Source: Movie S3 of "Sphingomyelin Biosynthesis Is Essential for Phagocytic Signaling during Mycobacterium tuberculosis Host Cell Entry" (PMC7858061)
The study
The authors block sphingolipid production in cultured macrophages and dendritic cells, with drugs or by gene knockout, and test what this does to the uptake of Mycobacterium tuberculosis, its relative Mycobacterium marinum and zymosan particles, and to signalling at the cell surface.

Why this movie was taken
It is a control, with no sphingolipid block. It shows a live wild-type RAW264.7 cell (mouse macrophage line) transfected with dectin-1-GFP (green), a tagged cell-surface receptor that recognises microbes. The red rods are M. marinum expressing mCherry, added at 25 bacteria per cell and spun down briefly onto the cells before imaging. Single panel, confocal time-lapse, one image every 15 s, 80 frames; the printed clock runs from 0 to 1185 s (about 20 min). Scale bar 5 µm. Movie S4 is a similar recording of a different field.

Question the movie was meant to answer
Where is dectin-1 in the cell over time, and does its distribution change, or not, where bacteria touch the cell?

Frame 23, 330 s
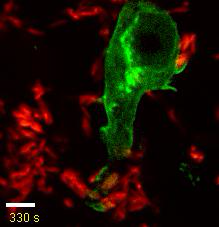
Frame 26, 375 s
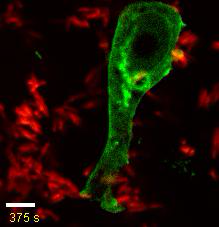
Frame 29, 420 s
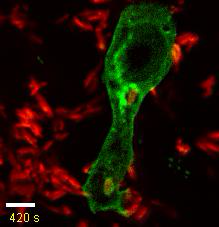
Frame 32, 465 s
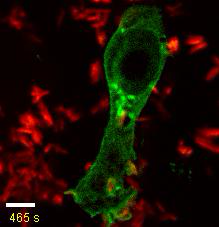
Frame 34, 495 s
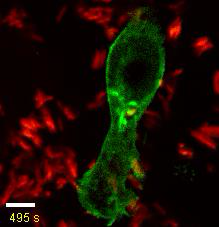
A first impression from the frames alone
The large internal receptor pool collapses after the first uptake and relocates between nucleus and phagosome. Seen: the strip alongside the nucleus is stable in shape and bright until about 300 s, thins from 330 s just after the first rod reaches it, and is almost gone by 495-600 s. What remains is a few clusters around the first vacuole at the nuclear pole. The notes put the loss of bright internal area at about 80% while the rim hardly dims, which argues against bleaching alone. Inference: phagocytosis may trigger pool membrane to be spent on the growing process and phagosomes, or the Golgi/recycling centre may reorient toward cargo. The order is suggestive from one event only, and a focus shift could contribute.

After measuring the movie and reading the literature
Receptor store shrinks as the cell stretches
In one macrophage, the bright internal store of the receptor dectin-1 shrinks about five-fold in the imaged slice over five minutes; it fell after only 2 of 5 bacterial uptakes, both while the cell was stretching out, and partly returned when the cell drew its arm in, so uptake is not shown to be the cause.

Missing tests first. There is one cell, one optical section, no compartment marker and no cell without bacteria, so the cause of the loss cannot be established.

The loss itself is real in the imaged plane. A bright strip of dectin-1-GFP beside the nucleus falls from 126±10 to 24.7±2.3 thousand units between frames 20-22 and 38-42, at every threshold and with bacteria masked. The rim is not dimmed (51 to 54) and surrounding bacteria show no focus jump. As a share of in-plane green the fall is about half. Two parts of the first reader's account fail: the pole does not gain signal (96 to 23), and the pool was not steady beforehand, its offset from the nucleus having risen from 9 to 20 px before any rod entered.

Was uptake the trigger? Of five uptakes picked by eye, the pool fell after two, frames 20 and 28, both while the cell re-extended its process; it did not fall after those at 41, 57 and 70. Against process area, raw pool moved oppositely in 3 of 3 shape phases, but the red-masked fraction in only 2 of 3. Rates of change agree (-0.83, circular-shift p 0.015; fraction -0.40, p 0.04). From frame 65 the process withdraws and the pool partly returns, 25 to 65, but only 16 to 37 away from red pixels, so some of the return is receptor round later phagosomes.

Two tests went against a simple geometric cause. The pool changes before the nucleus moves, not after, so nuclear sliding (about 7 µm) does not drive it. Haze over the nucleus halves instead of rising, so the missing material is not shown to lie above or below the nucleus. The rim sharpens at the same time, so the section through the cell did change. I keep the narrower statement that the loss accompanies elongation in this cell (about 55%). Spending on the first uptake (about 25%) is unsupported but not excluded, because first uptake and extension coincide.

Movie S4, 0 of 1, has weaker vesicles fading from frame 1 with no clear step at uptake. Fig 4A shows the strip for 90 s without comment; Fig S3A shows the S4 cell. Nearest known is Golgi PKC-epsilon disappearing as it gathers at phagosomes; organelle reordering with cell geometry is also known. What is left is a one-cell description, of low interest.

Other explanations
1. Pool spent on the process or first phagosomes (about 25%). For: rod reaches the pool at frame 22 and loss follows; frames 21-27 keep total in-plane green (597 to 624) while pool falls 45 and the rest gains 95; pool change slightly leads process change; nuclear haze does not rise. Against: 3 of 5 uptakes without a fall; the gain exceeds the loss and comes with more area in plane; from frame 27 to 39 the rest falls too (459 to 387); partial return. It is not excluded for the first uptake, which coincides with extension.
2. Golgi/recycling centre re-aims at cargo (about 12%). For: last clusters flank the vacuole. Against: pool-nucleus offset was rising before uptake; the vacuole moved to the existing pool; process and cargo lie in the same direction.
3. Bleaching alone (about 3%): rim steady, later recovery; bleaching does add a slow decline.
4. Stage focus jump (about 5%): bacteria stay equally sharp; a change of cell height is not excluded.

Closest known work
All opened by keyword passages only. Nearest: PMC6089528, review: live imaging showed Golgi-associated PKC-epsilon disappears as it rises at the phagosome. Same: perinuclear signal falls in uptake. Differs: peripheral kinase, Fc receptor; here the pool falls after 2 of 5 uptakes and partly returns.
PMC12307229: dendritic and T cells reorder nucleus, centrosome, Golgi and lysosomes under confinement. Same: organelle order follows geometry. Differs: no uptake, no dectin-1.
PMC6438586: TRAM vesicles/tubules recruited to entering E. coli; no pool loss in passages read.
PMC6861705: juxtanuclear Rab11 MHC-I store, citing TLR-driven delivery to phagosomes; another receptor.
PMC9942578, PMC7618678: dectin-1 at phagosomes and in mycobacterial infection; no pool dynamics in passages read.
PMC3694848: not opened, abstract only.
Left as new: only a description, in one cell, of a dectin-1-GFP pool whose in-plane signal falls and partly returns with cell shape.

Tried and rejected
Changed on review: my earlier claim that nuclear sliding drives the loss is dropped (lag test against it), and the label artefact is withdrawn because leaving the plane is untested. Also against my reading: over all frames, bleach-tolerant fraction vs process area -0.70 is only just beyond its most extreme circular shift -0.67; vs nuclear position -0.57 is inside the shift range (-0.81); in frames 1-20 that fraction does not follow process area (+0.26); red-masked pool stays below start (16 to 37); frames 1-6 may be cropped at the top. The late association weakens with masking (-0.82 to -0.60). First cross-cell measurement failed; the a check mask fails from about frame 73, values not used. One spurious registration (frame 26) not used. Nuclear position is its darkest spot, possibly the nucleolus. Uptake frames were picked by eye. S1, S2, S5-S7 not opened: no dectin-1-GFP.

